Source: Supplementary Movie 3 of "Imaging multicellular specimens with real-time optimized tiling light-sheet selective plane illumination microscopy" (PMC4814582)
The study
The authors build a light-sheet microscope (TLS-SPIM) in which a small, thin light sheet is moved quickly to several positions within the image plane, and test it on live C. elegans and zebrafish embryos.

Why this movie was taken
It is a test of 3D imaging in a dense specimen. A C. elegans embryo (strain OD95) expresses GFP::PLC∂PH (cell membranes) and mCherry::HIS-58, a histone H2B (nuclei); the frames look green for membrane and red-orange for nuclei, but no colour key is given. Upper left: 3D volume rendering; upper right: XY slice; lower left: XZ slice; lower right: YZ slice. Imaging began at about the 50-cell stage, every 30 min for about 5 h, at 20 °C; this movie holds time points 1-5. There are far more frames than time points, so most frames probably change the view or slice position, not the time; black slice panels are probably planes outside the embryo. A Bessel light sheet was tiled at three positions. No clock or scale bar is visible in the frames supplied.

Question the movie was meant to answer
How well can individual cells, their membranes and nuclei be made out throughout the embryo, in each viewing direction and at each time point?

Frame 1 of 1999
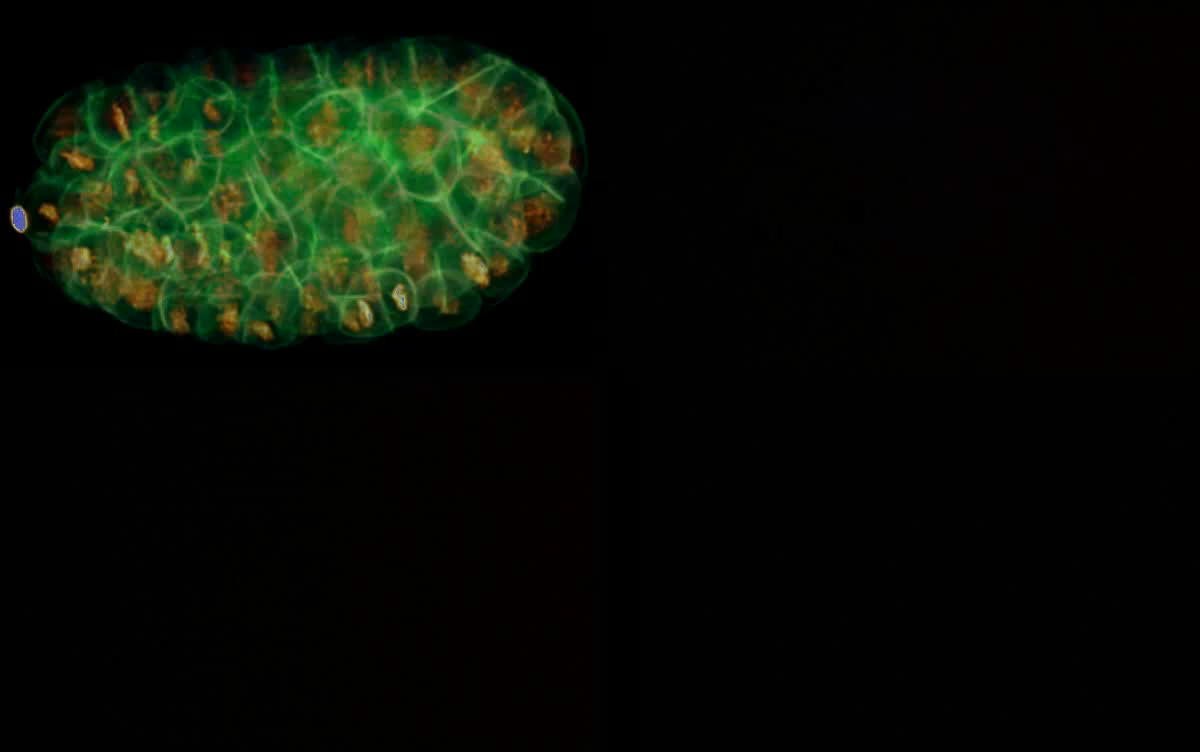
A C. elegans embryo divides inside a rigid eggshell without growing, so each round of cleavage partitions the same volume into smaller cells with largely invariant lineages. GFP::PLC∂PH binds the lipid PI(4,5)P2 on the inner face of the plasma membrane and outlines every cell. mCherry::HIS-58 is built into nucleosomes, so it marks the nuclei and shows how tightly the chromatin is packed. The experiment asks whether both can be followed through the full depth of the embryo as its cells multiply and rearrange.

The embryo is now a compact ovoid with several dozen nuclei visible from this one side, so it probably already holds more cells than the stated start near 50. Neighbours press into shared, fairly straight borders, while outer cells bulge at the free surface. Most nuclei are broad and mottled, as expected of interphase. A few cells along one flank hold small, bright, dense chromatin within rounded outlines, so they are probably in mitosis, though one view cannot settle this. From other work, gastrulation has begun by this stage, but no inward movement can be judged here. The very bright, compact histone body at one pole, apparently outside the cell mass, is probably a polar body, which would suggest that end is anterior. The slice panels are still empty, so interior cells cannot yet be assessed.

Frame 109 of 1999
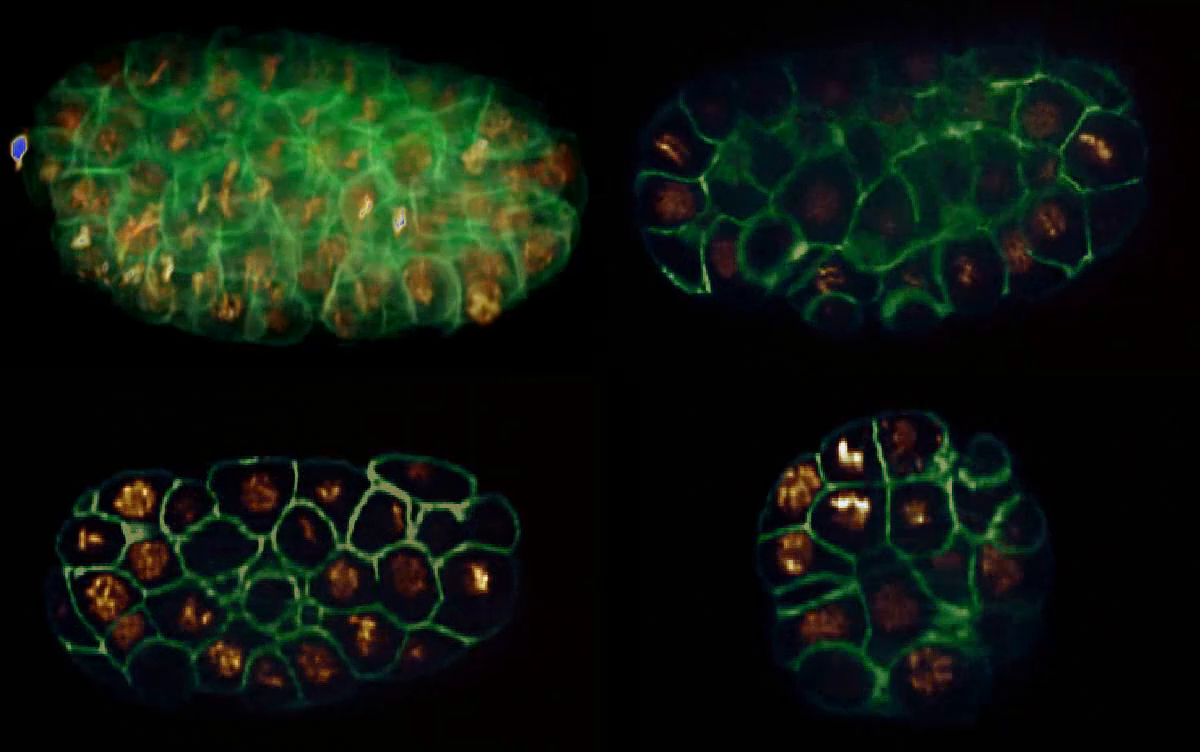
Many cells are in or approaching division together, more than the few along one flank I noted earlier. In sections through the interior, histone-marked chromatin forms short, dense bars in the middle of cells, which fit metaphase plates seen edge-on. Other nuclei hold coarse clumps, probably prophase condensation, while neighbours keep broad, dim interphase nuclei. This patchwork fits other work showing that related C. elegans cells divide in near-synchrony while lineages keep different cycle lengths. Brighter histone here probably means denser packing, although signal also varies with depth.

The embryo is solid: membranes meet in polygonal contacts right through it, with no large cavity. Cells that look empty were probably cut away from their nucleus. The polar histone body appears alone in cross-section before any cell does, strengthening its reading as a polar body.

These differences come from moving section planes and a turning view; no developmental progress can be claimed yet.

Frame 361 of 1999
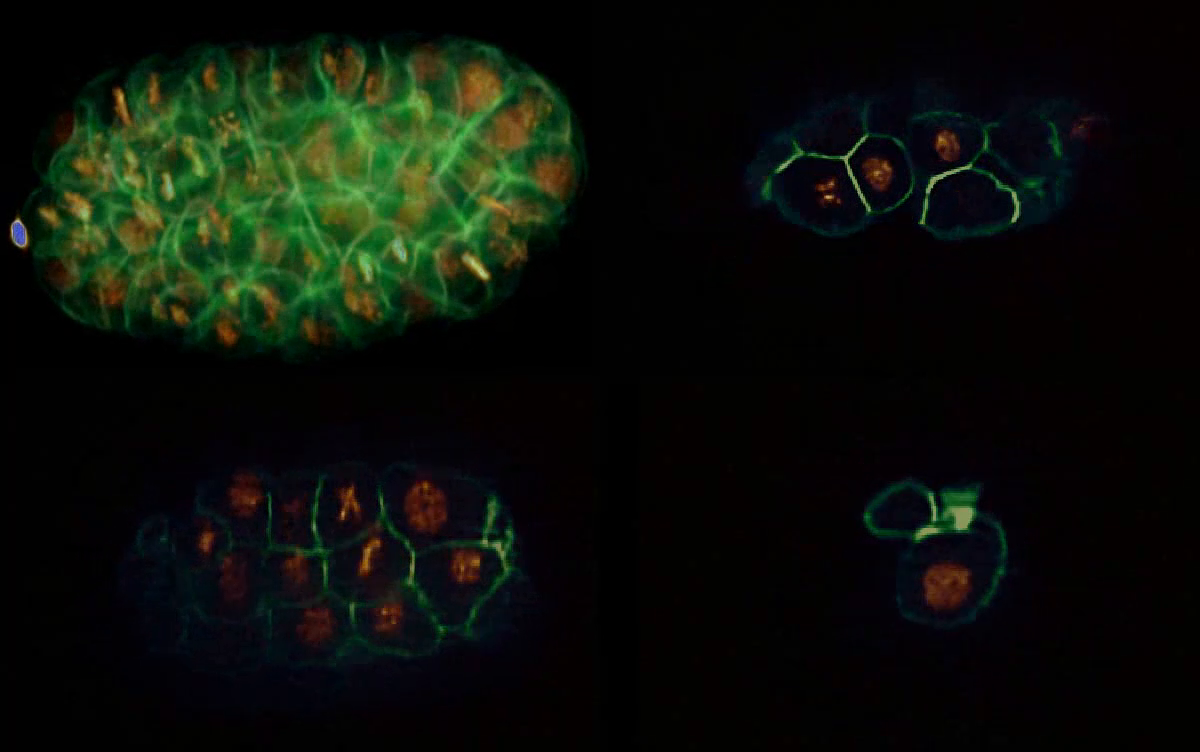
Division has gone past metaphase in some cells. One large anterior cell holds two parallel chromatin bars inside a single closed outline through many successive depths, which is anaphase: sister chromatids have separated but cytokinesis has not yet split the cell. Other near-surface cells show similar paired or V-shaped bars, or still single plates. Taken through its whole depth, the embryo holds roughly 100 to 130 cells, so it is past the stated 50-cell start.

The mitotic figures lie mostly in outer cells, especially toward the presumed anterior pole, whereas many deep cells and several at the opposite end keep large, round, mottled interphase nuclei. In other work, AB descendants, which form much of the anterior and outer layer, divide nearly together, while gut precursors lengthen their cycle as they move inside. Two adjacent deep cells in the posterior half stand out slightly: their mottled nuclei and PLC∂PH outlines are brighter than those of other deep cells. They could be gut precursors or newly born germline sisters, Z2 and Z3; no lineage was traced.

Sections place the polar histone body just outside the cell outlines, supporting the polar-body reading. Only a few cells remain in two slices because those planes graze the embryo's edge. This is still one developmental moment, so neither chromosome movement nor cell ingression has been observed.

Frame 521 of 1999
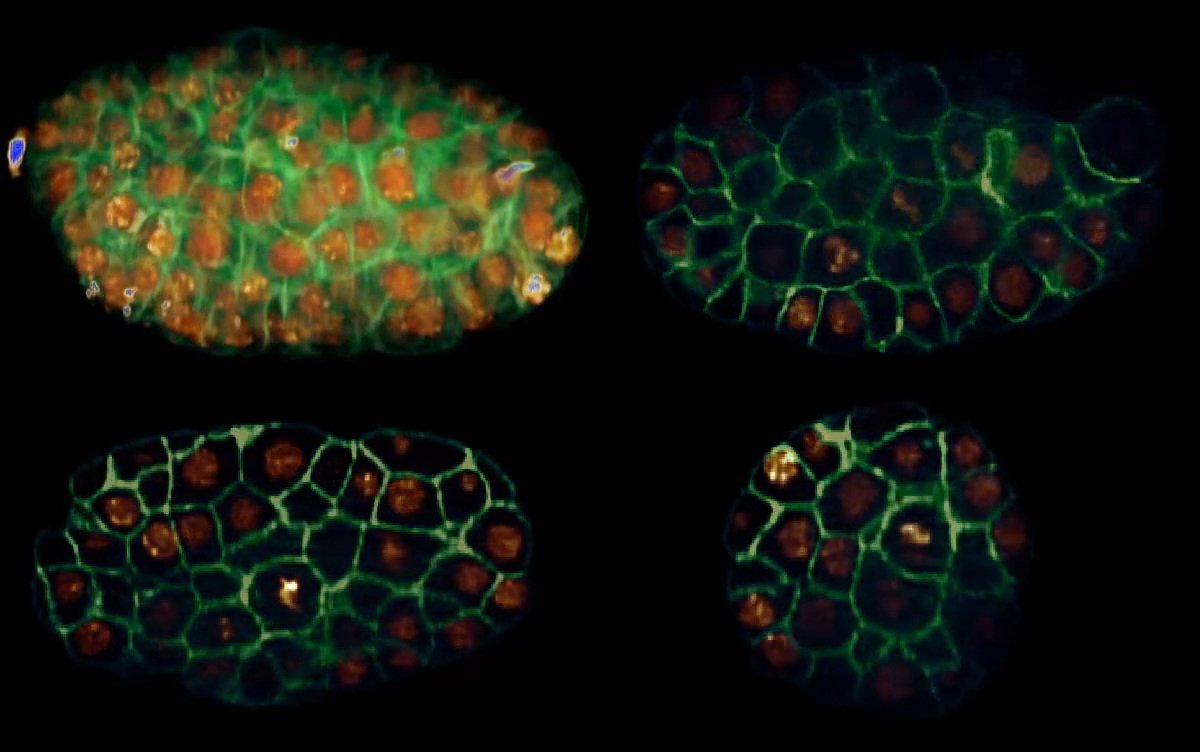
Most cells have left mitosis and rebuilt interphase nuclei. The embryo has switched to what is probably the next time point, about 30 min later. The plates and separating bars that crowded the presumed anterior outer layer are largely gone, replaced by many round, mottled histone-marked nuclei. The simplest reading is that this division round finished and chromatin decondensed in the daughters, although anaphase-to-daughter transitions fell between time points and no cell was followed through.

Division now involves scattered cells. In sections, a large, rounded interior cell holds one compact, bright chromatin mass, probably mitotic, among interphase neighbours. Near the presumed posterior pole, one very bright body looks broad face-on and narrow as the view turns, as a metaphase plate would. These may be slower-cycling lineages, but none can be identified.

Interior cells remain tightly apposed, with bright PLC∂PH signal where several membranes meet or lie obliquely. Ingression cannot be judged.

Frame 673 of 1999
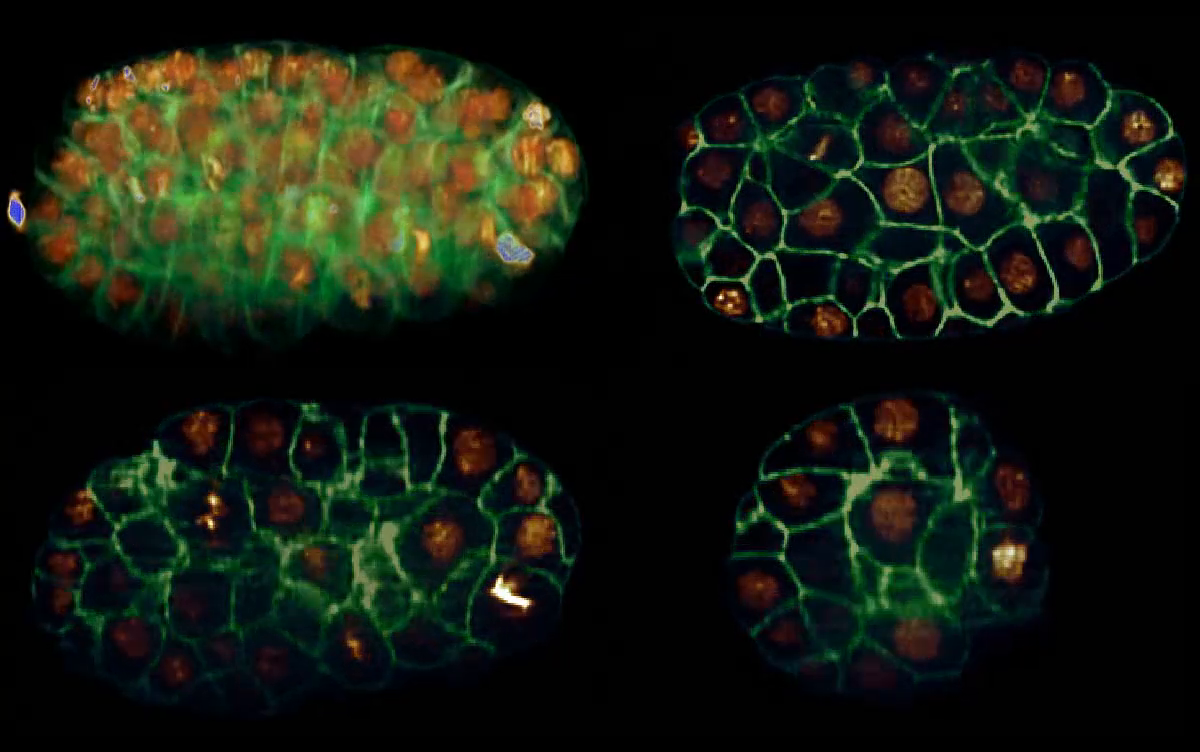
The embryo shows no clear developmental step here. The same bright chromatin bodies persist as the view turns, so this is still one time point, but the sections reveal more ongoing division than my last note implied. Several interior and underside cells hold compact histone-marked bars, and toward the presumed anterior one cell keeps two parallel bars inside one outline through successive depths, fitting anaphase. Most nuclei remain round and mottled, so one wave of cells is in mitosis while others rest between divisions. The very bright posterior body appears in section as a dense bar inside a large, membrane-bounded cell, which strengthens the metaphase reading.

Deep in the posterior half, two adjacent cells stand apart from the rest. Their nuclei are full-sized and mottled with bright patches, carry up to about twice the histone signal of typical nuclei nearby, and lie inside unusually strong PLC∂PH outlines. They sit where the slightly brighter pair sat at the first time point and are still two. In other work the germline sisters Z2 and Z3 stay undivided through embryogenesis (PMC9536838), so they fit well, although no lineage was traced.

Along one surface, cells stand side by side with straight lateral membranes over larger central cells with big interphase nuclei. Those central cells could include gut precursors, which divide slowly after moving inside in other work, but no inward movement was seen.

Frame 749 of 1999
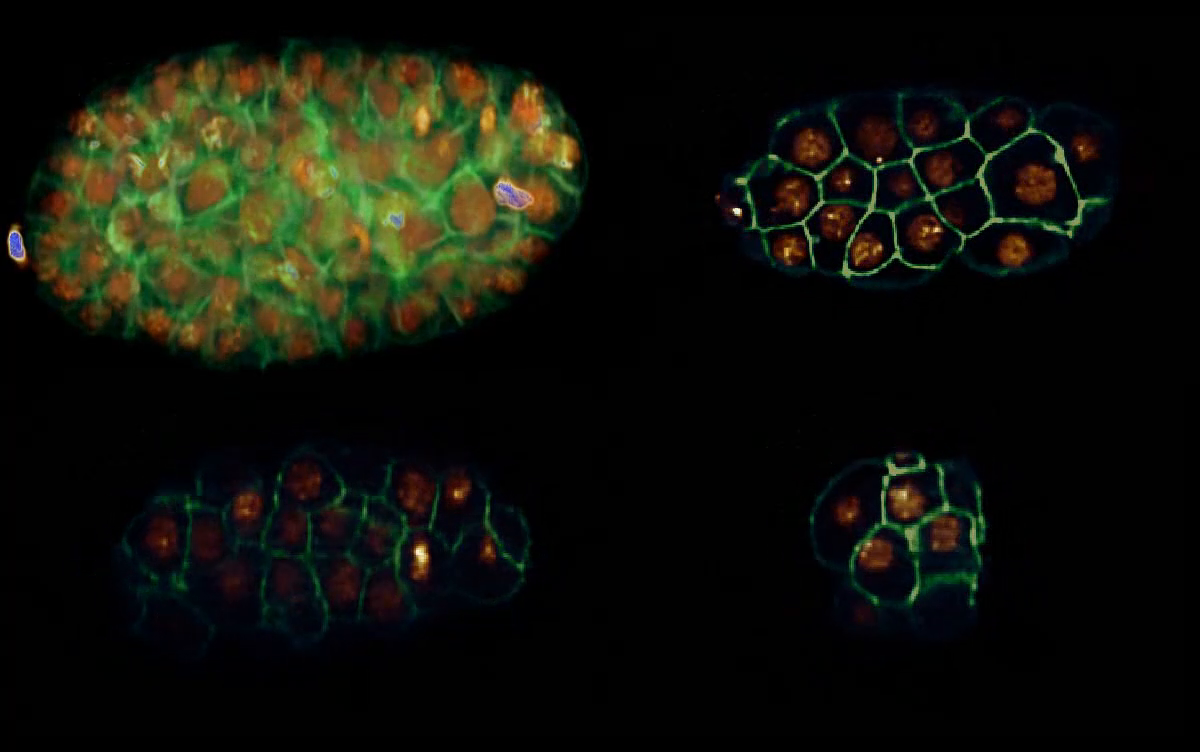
The embryo is still at one developmental moment: the view turns and the sections run out toward its surface, so the shrinking outlines are not cell loss, and no division or cell movement has been observed. The posterior chromatin body now cuts as a thick bar, then a thin one, inside a large cell in cross-section. A flat, dense sheet seen from several directions is what a metaphase plate should be. A second compact bar, in a narrower cell toward the same end, suggests another cell in mitosis.

Near this surface, cell size is uneven. Small cells with small, mottled nuclei crowd the presumed anterior, while much larger cells with broad nuclei lie toward the posterior. Because cleavage divides a fixed volume, this probably reflects more rounds of division in the anterior, as in AB lineages in other work, or unequal divisions, though section depth contributes.

At the posterior tip, one small cell is nearly filled with bright, clumped chromatin, probably prophase; its lineage is unknown.

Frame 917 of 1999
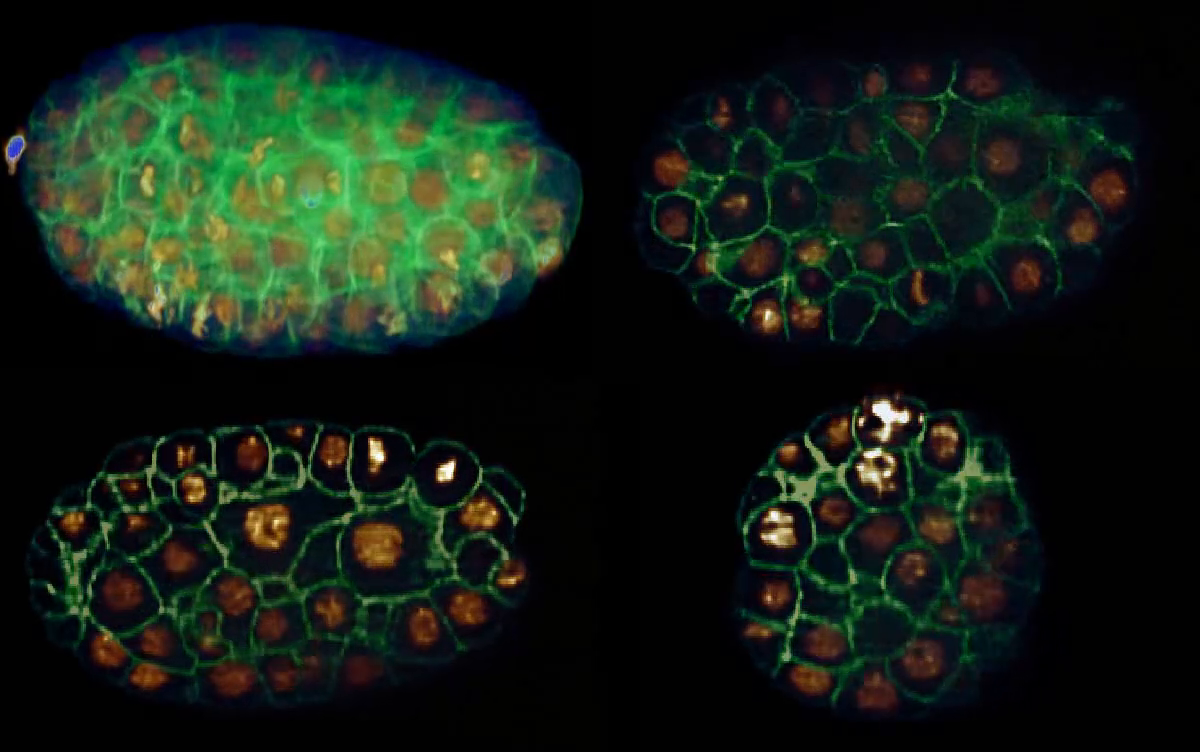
The embryo has entered another round of division, in what is probably its third time point, about an hour after imaging began. The very bright posterior plate is no longer evident in the whole-embryo view, so that cell has probably finished mitosis, though its division fell between time points and the rendering also changed. Sections now cut other cells in mitosis: several outer and near-surface cells hold dense chromatin bars, and at least one outline encloses two separated bars, fitting anaphase. In cross-section, three neighbouring cells near one side have bright, coarse chromatin, probably condensing together as related cells would.

Deep inside, two large cells keep broad, mottled, uncondensed nuclei while smaller cells surround them, some with metaphase-like plates. They lack the extra-strong membrane outlines of the possible germline pair, which strengthens the gut-precursor reading, since in other work those cells move inside and then divide slowly; other lineages remain possible. Their inward movement was not seen; the growing sections only reach deeper into the embryo.

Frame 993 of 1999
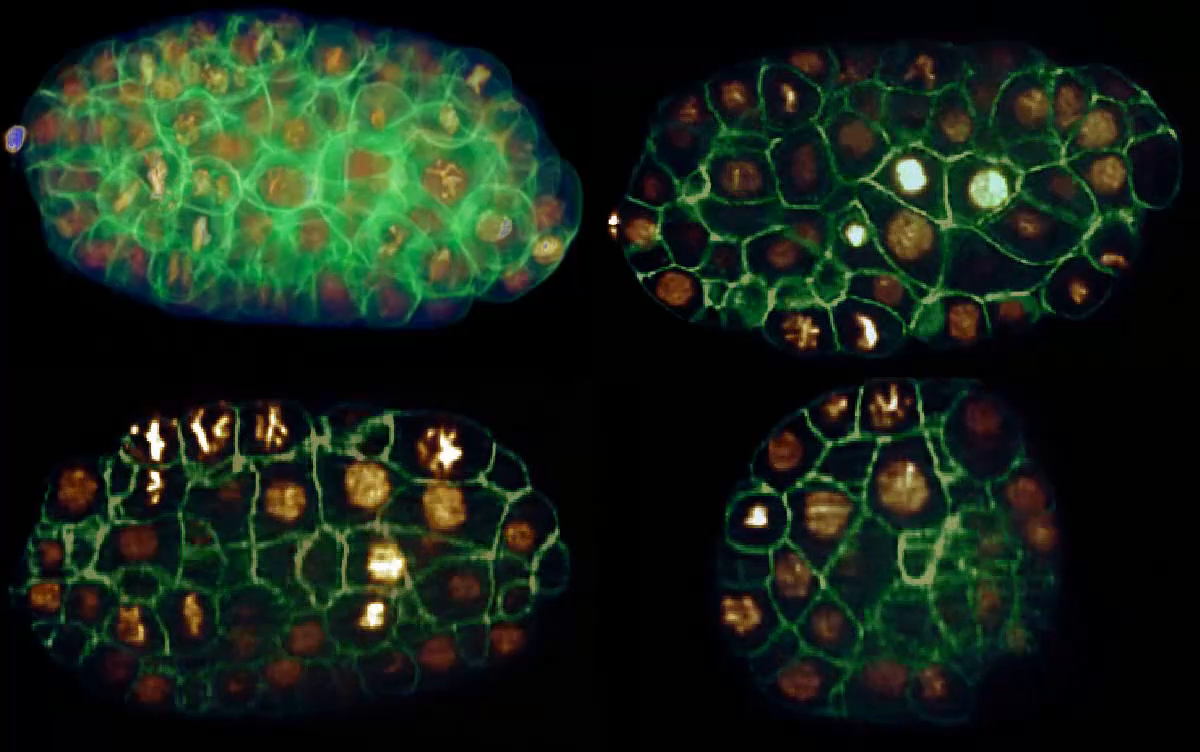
The embryo is still in its third time point, so no cell has been seen to divide. The deeper planes show how differently its layers are cycling. Along one side, three adjacent outer cells hold irregular, dense chromatin bars or clumps, and another outer cell further along is also condensed, consistent with prometaphase or metaphase. Such neighbours are probably related cells keeping near-synchrony, while most interior nuclei remain round and mottled.

In the core, the pair of adjacent cells in the posterior half has become exceptionally bright. Both nuclei are round and about as wide as the nuclei beside them, so the signal reflects more labelled histone rather than a mitotic figure, and their PLC∂PH outlines are also stronger than average. The pair occupies the same place, and numbers the same two, as at the earlier time points. Undivided germline sisters Z2 and Z3 are therefore the leading reading, although both nuclei are at the top of the display range and no lineage was traced.

A much smaller, very bright body nearby sits inside its own small, round membrane outline, without the breadth of a working nucleus. An engulfed dying cell fits best. The second polar body is less likely, since in other work its histone signal disappears about an hour and a half after it is engulfed at the four-cell stage (PMC11581207). The histone body outside the anterior tip is probably the first polar body.

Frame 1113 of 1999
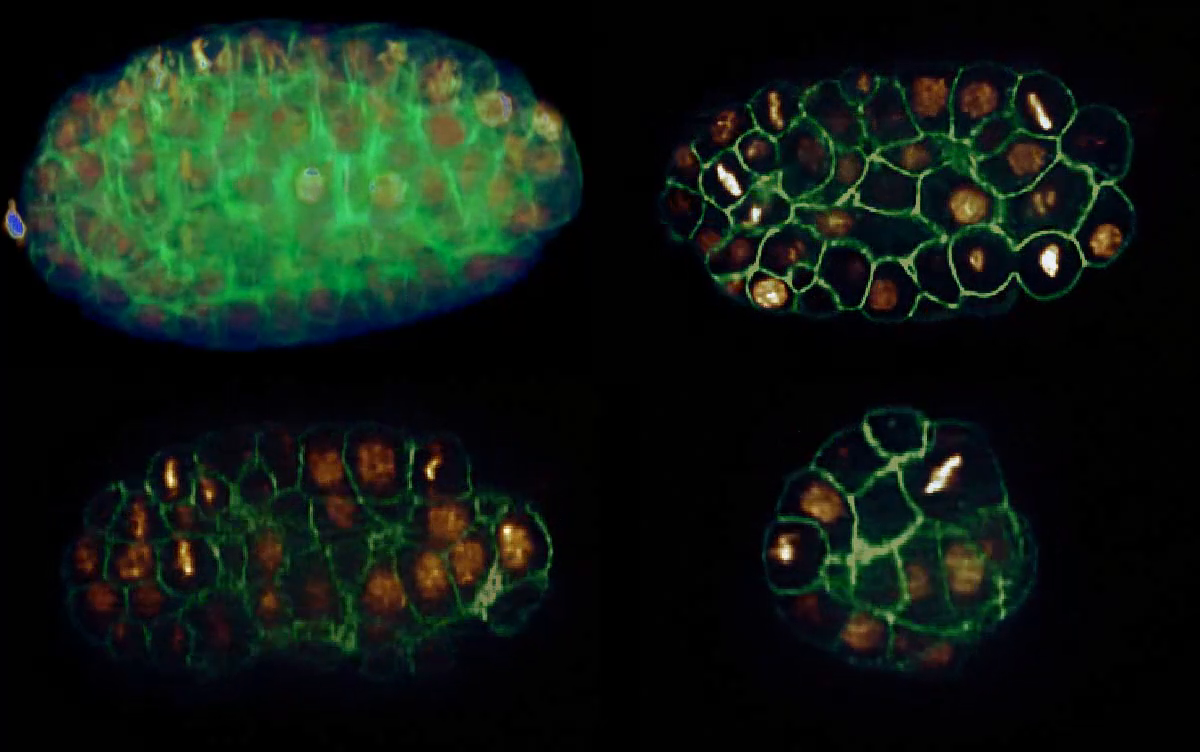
Outer cells are at successive steps of the same division, although this is probably still the third time point and no single cell has been followed through. As the sections moved, a row of neighbours along one side showed a metaphase bar, then two facing bars inside one outline (anaphase), then a pinched pair with chromatin in each lobe (cytokinesis). Anaphase lasts only minutes in these embryos, so these neighbours are probably closely timed relatives. Several of them split along the surface, which would keep both daughters in the outer layer. The current section shows another probable pinched pair near the posterior, beside cells with edge-on plates.

The two very bright interior nuclei are round and full-sized in every section direction, unlike a metaphase plate, and their cells remain two separate, closed outlines while neighbours divide. This favours the germline sisters Z2 and Z3, which in other work are born early, arrest in G2 and do not divide in the embryo (PMC9536838). Their extra signal could be newly made reporter, because transcription first switches on in the germline when these cells are born (PMC11631511), or maternal product kept longer than in other cells. Their lineage was not traced.

